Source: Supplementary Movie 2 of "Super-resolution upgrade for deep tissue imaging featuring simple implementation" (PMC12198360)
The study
The authors modify a two-photon laser-scanning microscope with a cylindrical lens, a field rotator and an sCMOS camera. A line focus is stepped across thick tissue to make a striped illumination pattern, and structured illumination (SIM) images are computed from the raw frames.

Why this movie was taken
It is the speed test. The sample is a commercial Pinus radiata section (autofluorescent, no added stain; not a live time course), excited at 800 nm. Colour shows fluorescence intensity in false colour. Left: WiL-2PM, camera in rolling shutter mode. Middle: LiL-2PM, camera in lightsheet shutter mode, where only a narrow band of rows is exposed; fine horizontal stripes are the illumination pattern. Right: LiL-SIM, computed from three pattern phases at one stripe orientation only; this panel is empty at the start. Line exposure 1 ms. Printed labels: 76 ms per frame, 228 ms per reconstruction, frame counters 1 to 120 and up to reconstruction 40; no clock. Scale bar 5 µm.

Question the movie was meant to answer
How fast can the setup record and reconstruct images at one pattern orientation, and how do the three image types look for the same area?

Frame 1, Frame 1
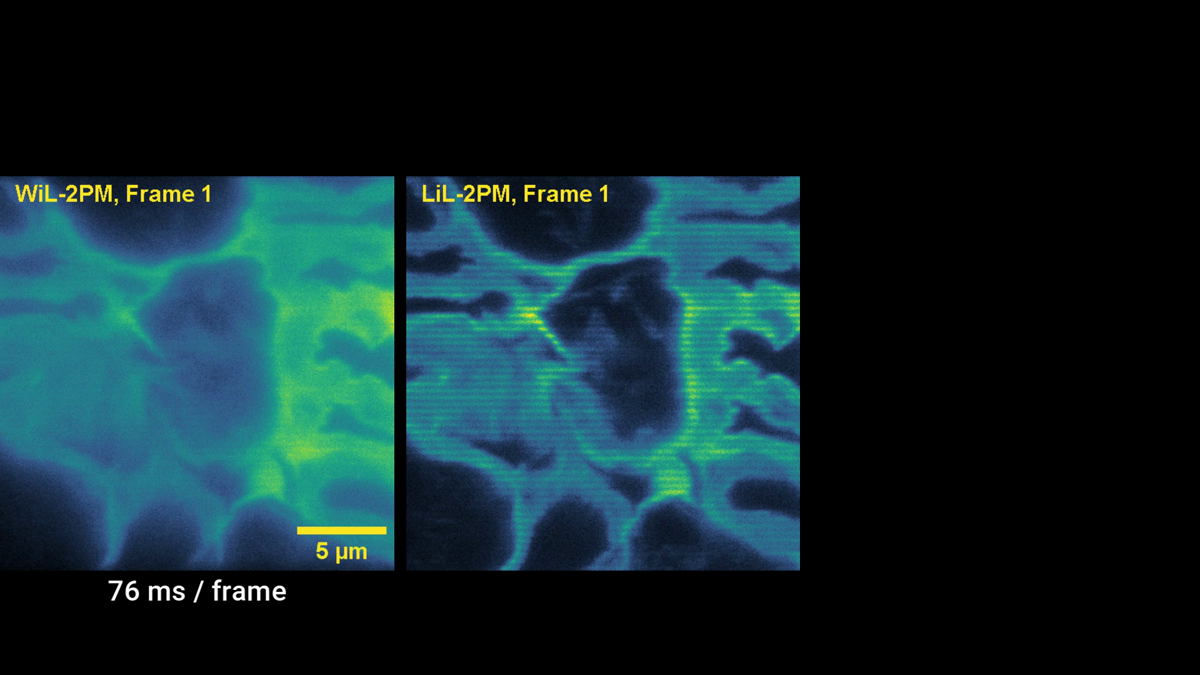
The specimen is a prepared section of Monterey pine, so its cells are no longer active; what remains is mainly the wall framework that once stiffened the tissue and, depending on the tissue, channelled water. With no added stain, the signal comes from the material's own fluorescence, probably mostly from lignin and other phenolics, which two-photon excitation at 800 nm is known to excite in conifer walls. Lignin binds the cellulose network into a rigid, water-resistant composite, and its fluorescence survives sectioning.

Fluorescent wall-like material surrounds rounded, dark spaces, probably cell lumens, and an irregular central cavity several micrometres across. A bright rim and corner border this cavity, perhaps where phenolics are denser or the wall stands edge-on. Narrow dark clefts enter the fluorescent material on both sides; they could be pits, gaps between wall layers or preparation cracks, and this plane alone does not settle the cell type.

The cavity looks hazy in WiL-2PM but much darker in LiL-2PM, with faint material inside, so much of the haze is out-of-focus or scattered light rather than cell contents. The regular stripes are illumination, not wall lamellae. No reconstruction exists yet; the test is how quickly, and how clearly, this fixed architecture can be resolved.

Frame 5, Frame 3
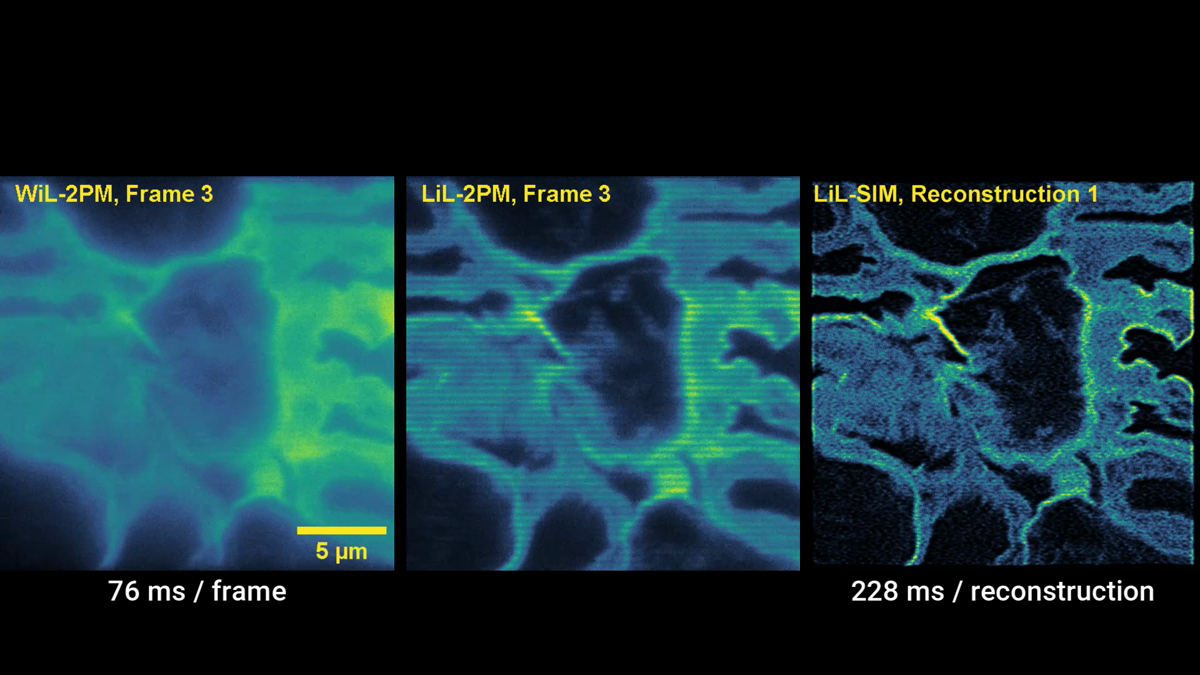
The pine walls hold still across these three frames, as expected of a dead, lignified framework; what is new is the first LiL-SIM reconstruction, in which their architecture is easier to read. The bright corner beside the central cavity now resolves into a thin strand about 3 µm long, with a dark gap partly separating it from the broader material behind. It could be a wall layer seen edge-on, or one that peeled away during sectioning.

Faint patches and a fine thread remain inside the cavity after much of the haze is suppressed, so some material probably does lie in this plane: perhaps dried cell contents, wall debris or an obliquely cut wall surface. The clefts have crisp, bright borders, which may mean phenolic-rich linings, but SIM processing can exaggerate edges, and one stripe orientation sharpens detail mainly across the stripes. Whether the clefts are pits or cracks stays unsettled.

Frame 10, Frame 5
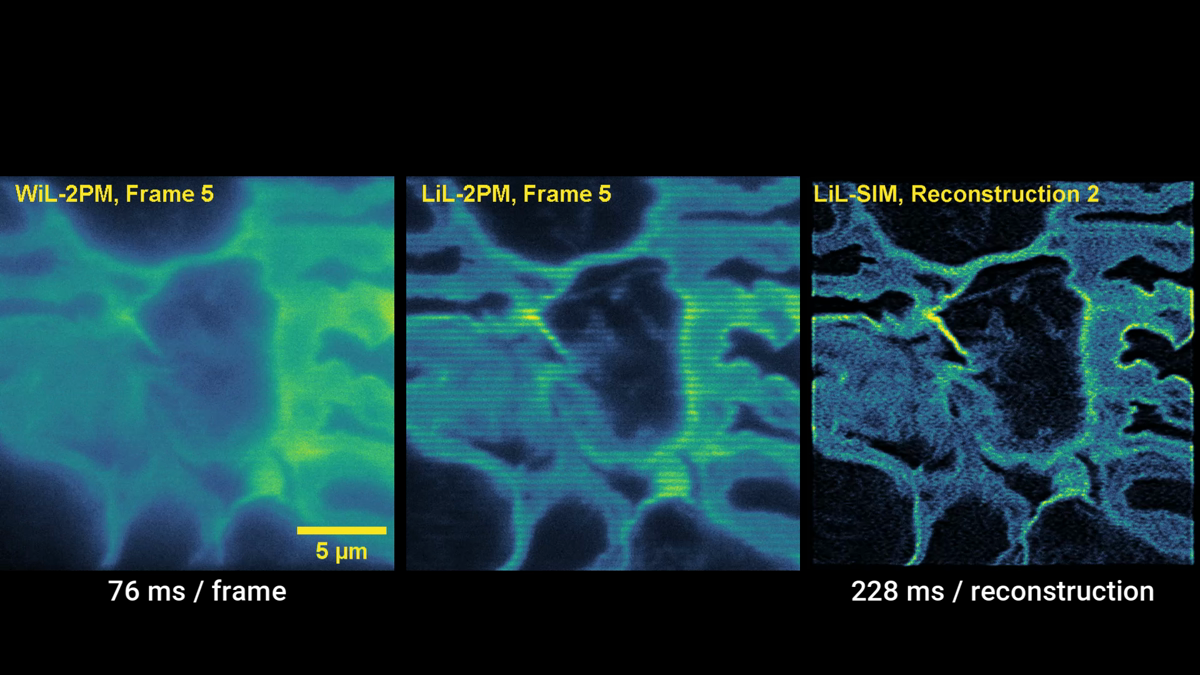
The pine tissue does not visibly change: the walls, clefts and lumens keep their shape and position, as expected of a fixed lignified framework over a fraction of a second. The brightest walls in LiL-2PM dim by less than 1% over these first frames, too little to tell bleaching of their phenolics from instrument drift. Small brightness shifts along the walls in LiL-2PM follow the moving stripes, not chemistry.

The second LiL-SIM reconstruction repeats the strand at the cavity corner, and also the fine thread and faint patches inside the cavity. Because LiL-2PM shows the thread and patches too, they are probably real material and not random noise, which strengthens the earlier reading; whether they are dried contents, debris or a torn wall layer is still open. Repetition alone cannot confirm the bright cleft linings, since an edge artefact of the processing would repeat as well. The fine speckle across the walls should not be read as cellulose texture.

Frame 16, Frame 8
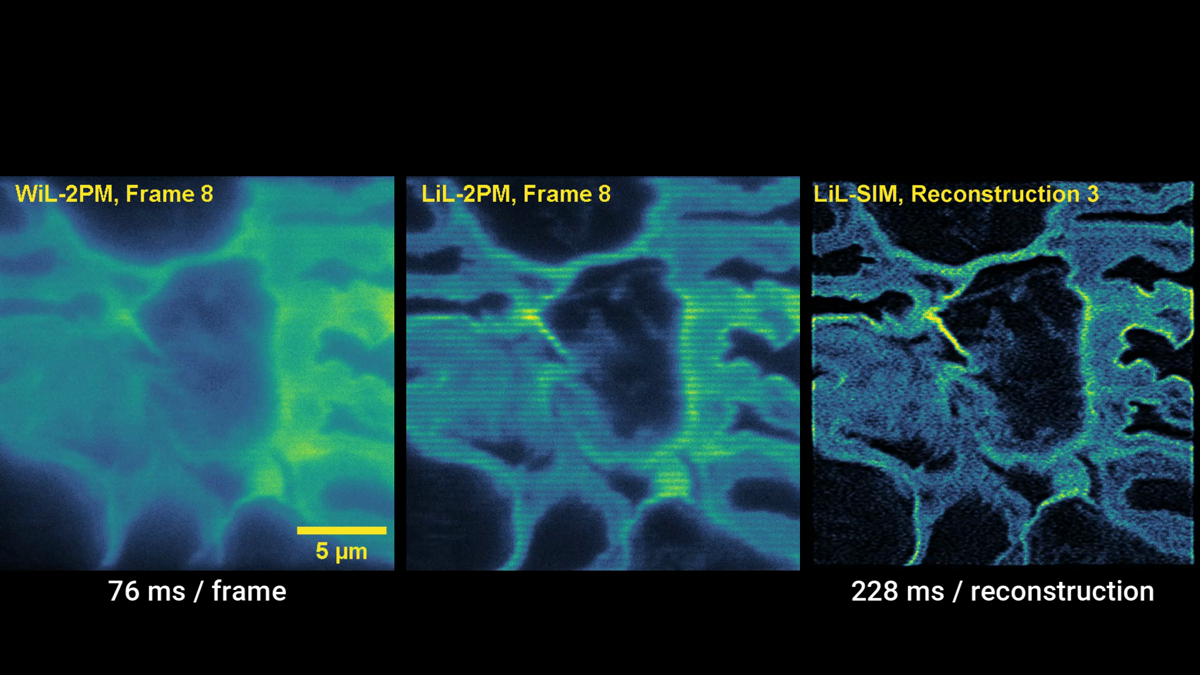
The pine tissue again shows no movement or visible change over these three exposures, about 0.23 s. The wall framework, strand and faint cavity material keep their places in the third LiL-SIM reconstruction. The brightest walls in LiL-2PM are about 1% dimmer than in the first frames, so any bleaching of the wall phenolics so far is very small.

The useful evidence concerns the clefts on the right of the cavity. In LiL-2PM, before any reconstruction, the wall bordering the largest cleft is brighter than the wall behind it, most clearly in frame 6, and the bright edge follows the cleft's curve. Its strength varies with stripe position, but the rim is probably partly real and not only a SIM edge effect. The wall surface there may carry more phenolics, or may simply stand edge-on through the focal depth. A lined natural opening such as a pit would fit, but so would a split along a lignin-rich wall layer.

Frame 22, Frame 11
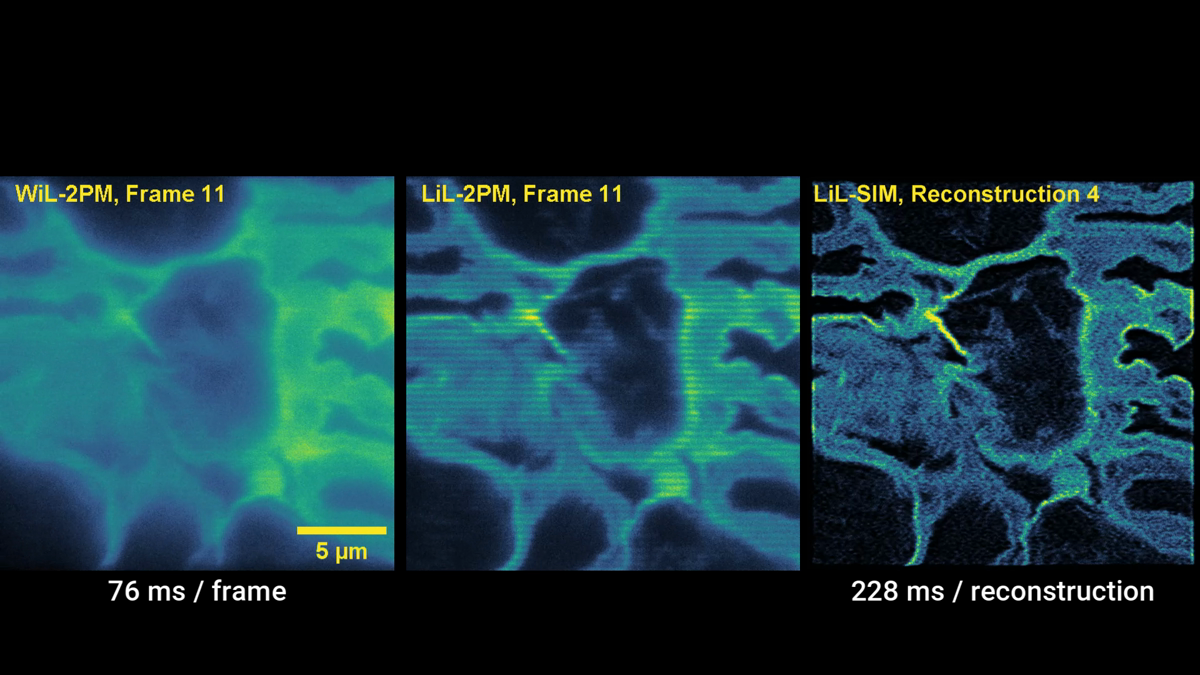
The pine tissue again shows no movement or lasting change in brightness over another 0.23 s. The fourth LiL-SIM reconstruction returns the same walls, strand and cavity material, as expected of a dead, rigid framework.

One feature not yet discussed is the compact bright body just below the central cavity, about 2 µm across, where walls meet between the rounded lumens. It stays bright in both WiL-2PM and LiL-2PM, so its strong fluorescence is not made by the SIM processing. In conifer wood, the middle lamella at cell corners is especially rich in lignin, so this may be such a corner, but thicker material or another phenolic deposit would also fit. A narrow, curved dark gap separates it from the wall beside it, perhaps a weak boundary between wall layers that opened during preparation. LiL-SIM shows the body less prominently, probably because processing favours fine edges over broad signal, so its dimmer look there does not mean less lignin.

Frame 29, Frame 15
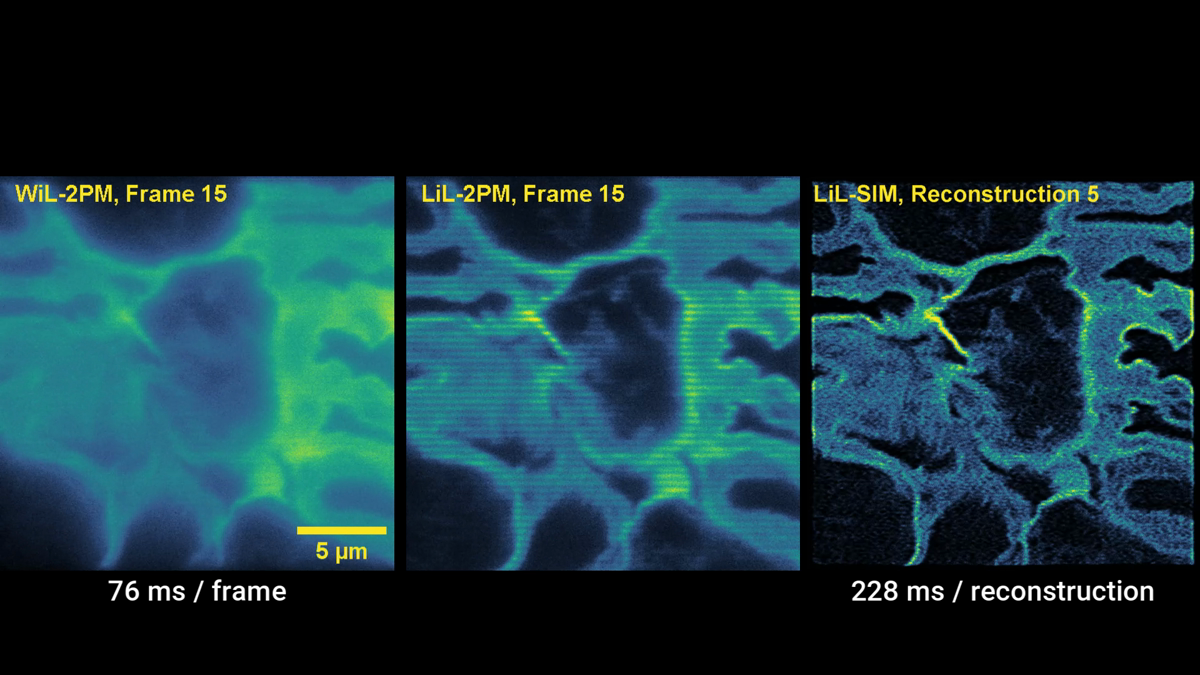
The pine walls again show no movement over these four frames, about 0.3 s, and the fifth LiL-SIM reconstruction returns the same architecture. Across the first 15 frames, however, the brightest walls in LiL-2PM have dimmed by about 2% while the darkest spaces have brightened by about 4%, so the image is slowly losing contrast. Some bleaching of the wall phenolics, partly hidden by rescaling of the display, would do this, but so would slight drift of focus or shutter timing.

The fixed tissue does show that the central cavity has two unlike borders. On the side facing the large clefts, the wall forms a continuous bright band about 1 µm wide, visible in LiL-2PM as well as LiL-SIM. It runs across the stripes, where single-orientation SIM sharpens least, so the band is unlikely to be only a processing artefact. The wall there probably stands steeply through the focal plane, or carries a more lignin-rich layer. On the opposite, lower side, the fluorescence fades gradually into the cavity, as expected if the wall slopes away or was cut obliquely. Some of the faint patches inside may therefore be sloping wall surface and not cell contents, though one plane cannot prove it.

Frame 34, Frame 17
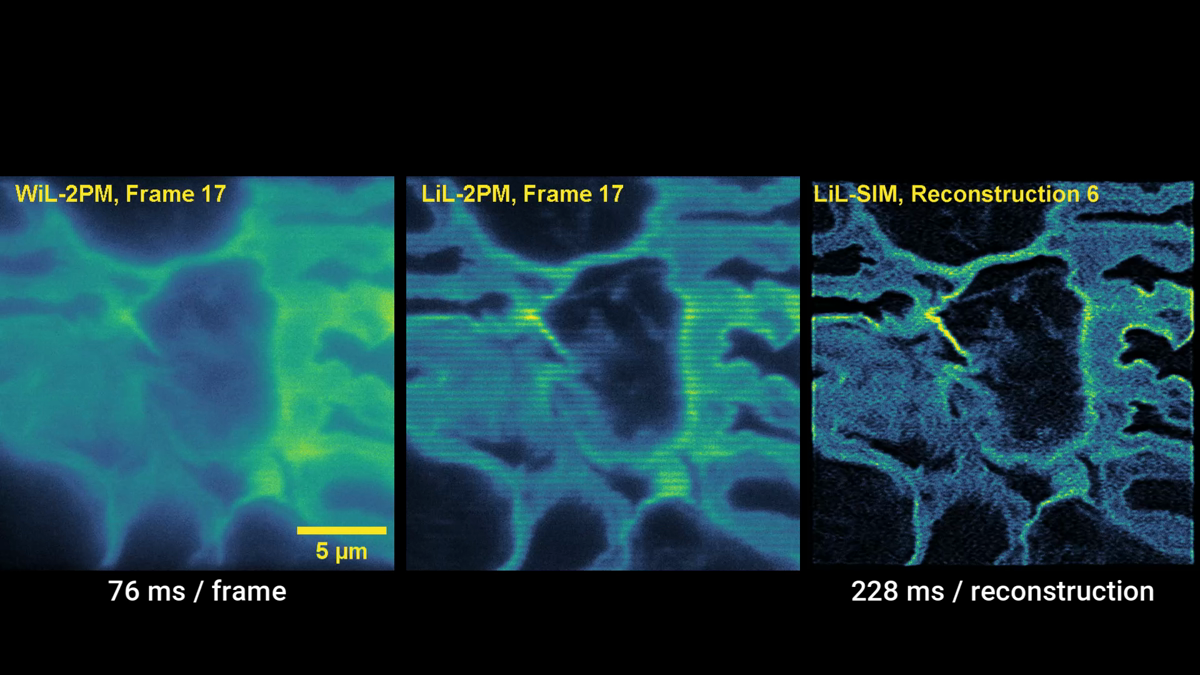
The pine tissue shows no movement over these two frames, about 0.15 s, and the sixth LiL-SIM reconstruction returns the same walls, strand and faint cavity material. The slow loss of contrast in LiL-2PM continues too gradually to see within this interval.

The scale bar limits what the rounded spaces can be. Along the lower edge, where the image cuts them off, the middle one is about 4.5 µm wide, the left one at least 6 µm and the right one at least 8 µm; the one above the cavity is more than 9 µm wide. In the authors' depth stack of the same pine material (Supplementary Movie 1), open lumens are roughly 11 to 16 µm across, and radiata pine tracheids can be wider still. The larger spaces could therefore be ordinary lumens cut off by the image, whereas the middle one may be a narrow latewood lumen, a small cell, an obliquely cut cell end or a gap between cells. The partition between the middle and right spaces appears as a thin, irregular bright line in LiL-SIM but a broader band in LiL-2PM, so a single plane cannot show whether it is a complete double wall or a thinner remnant.

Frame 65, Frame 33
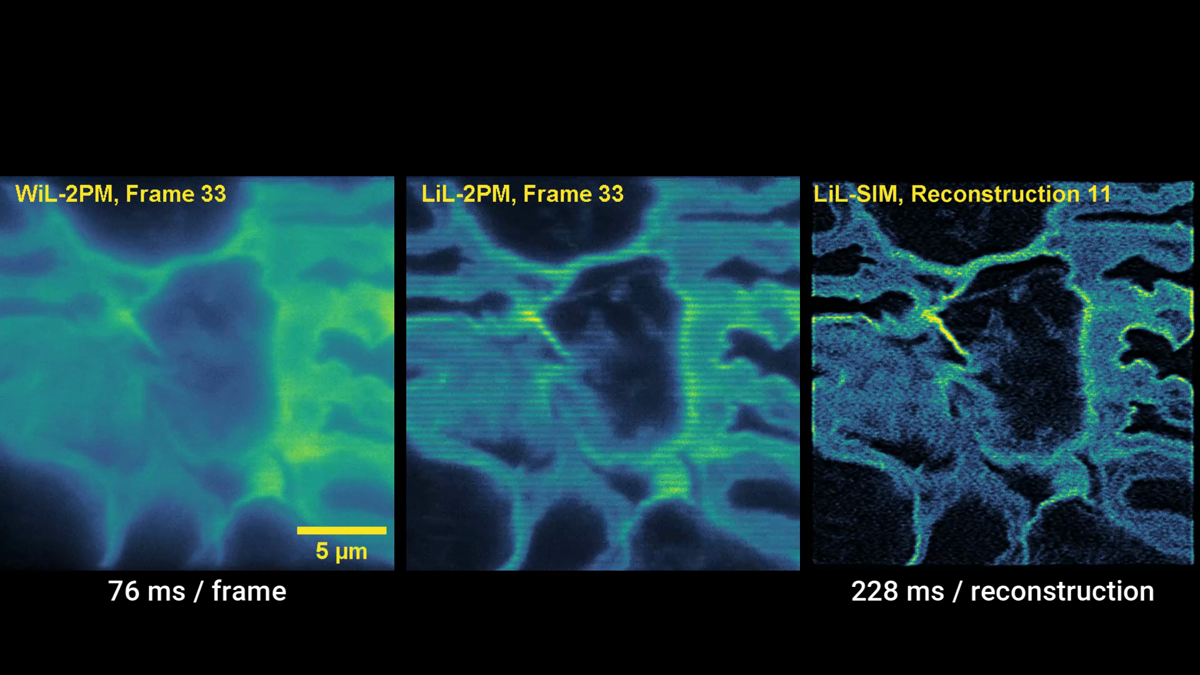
The pine tissue shows no movement over these 16 frames, about 1.2 s. Five further LiL-SIM reconstructions return the same strand, clefts and cavity material, so the rigid framework holds still long enough for three-phase imaging. After about 2.5 s in total, the brightest walls in LiL-2PM are about 3% dimmer than at the start and the darkest spaces about 5% brighter, so modest bleaching of the wall phenolics is possible, although instrument drift would look similar.

The stable reconstructions refine the frame 15 reading: the cavity's lower border does not simply fade away, because the bright wall band curves round beneath it, with a weaker, hazy zone on its inner side. A dark gap under part of this band separates it from the wall material below. The band may therefore be a wall layer belonging to the cavity, with some of its surface sloping inward. The gap could be a split between neighbouring walls, perhaps near the middle lamella, or a natural space; this single plane cannot distinguish them.

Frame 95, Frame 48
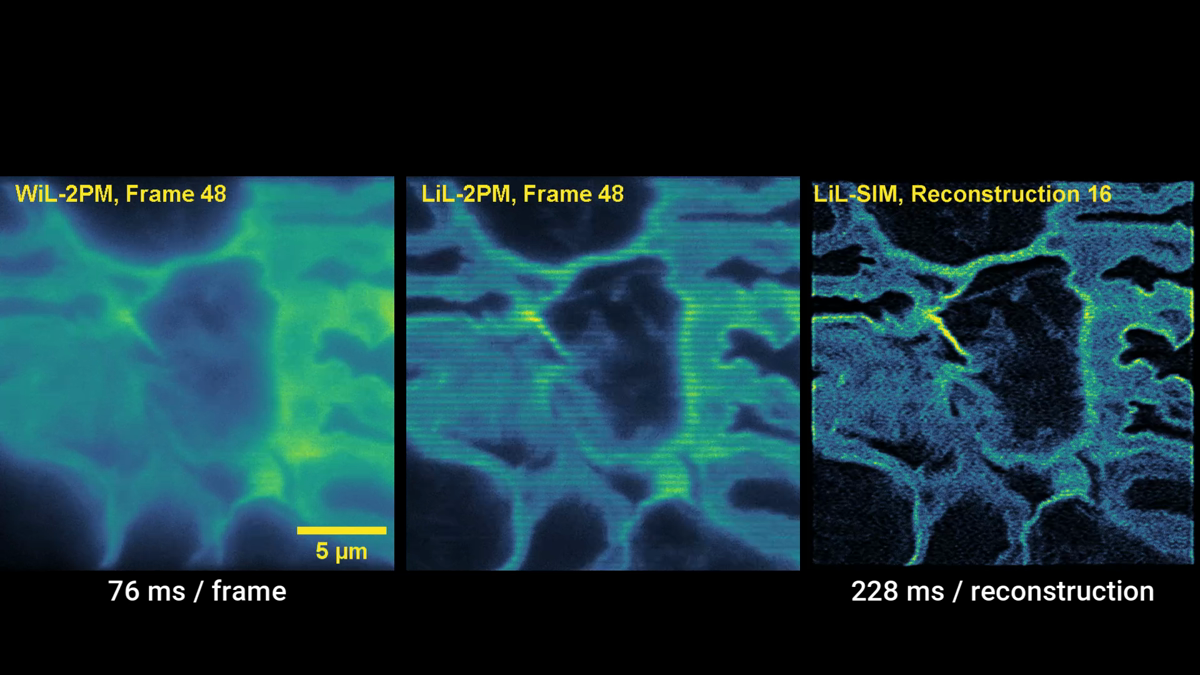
The pine tissue shows no movement over these 15 frames, about 1.1 s. Five more LiL-SIM reconstructions return the same walls, while the slow loss of contrast in LiL-2PM goes on: after about 3.6 s the brightest walls are about 4% dimmer than at the start.

This stillness says something about the faint material inside the cavity. Loose submicrometre debris in watery fluid would be expected to jitter or drift by a micrometre or so in this time, yet the patches and thread keep their places in LiL-2PM and LiL-SIM. They are therefore probably attached to the wall or held in a solid mounting medium, which is common in commercial slides. The thread runs obliquely for roughly 6 µm, from near the bright strand toward the opposite upper wall, with a darker gap between it and the wall above. It could be a thin wall film or dried residue seen edge-on, but immobility alone cannot separate these, because a solid mountant would hold any debris equally still.

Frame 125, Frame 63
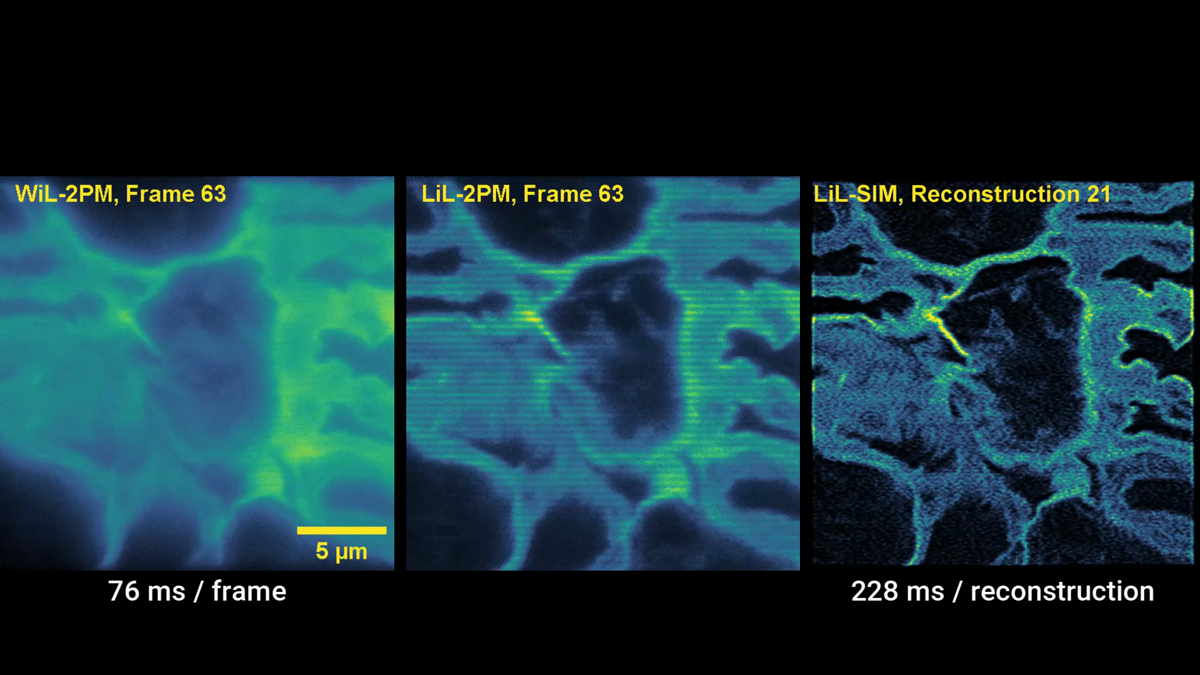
The pine tissue again shows no movement over these 15 frames, about 1.1 s. Five more LiL-SIM reconstructions return the same framework; after about 4.8 s the brightest walls in LiL-2PM are between 4 and 5% dimmer than at the start and the dark spaces about 10% brighter. Small changes in grain along the thread are no larger than the noise between reconstructions.

The steady framework shows how the bright strand meets the wall. Its tip does not end freely: it turns into a dimmer link, about half a micrometre long, that reaches the wall material below. There the wall forms a small arch around a slit about 1 µm long, and one limb of the arch fades toward the band beneath the cavity. Strand, link and arch shut a dark wedge of space off from the cavity, and LiL-2PM shows the link and a fainter curved edge too, so both are probably real. The strand and arch could be parts of one wall layer that lifted away from the material behind during sectioning, which would favour the earlier peeling idea, but a single layer weaving in and out of this plane would look similar.

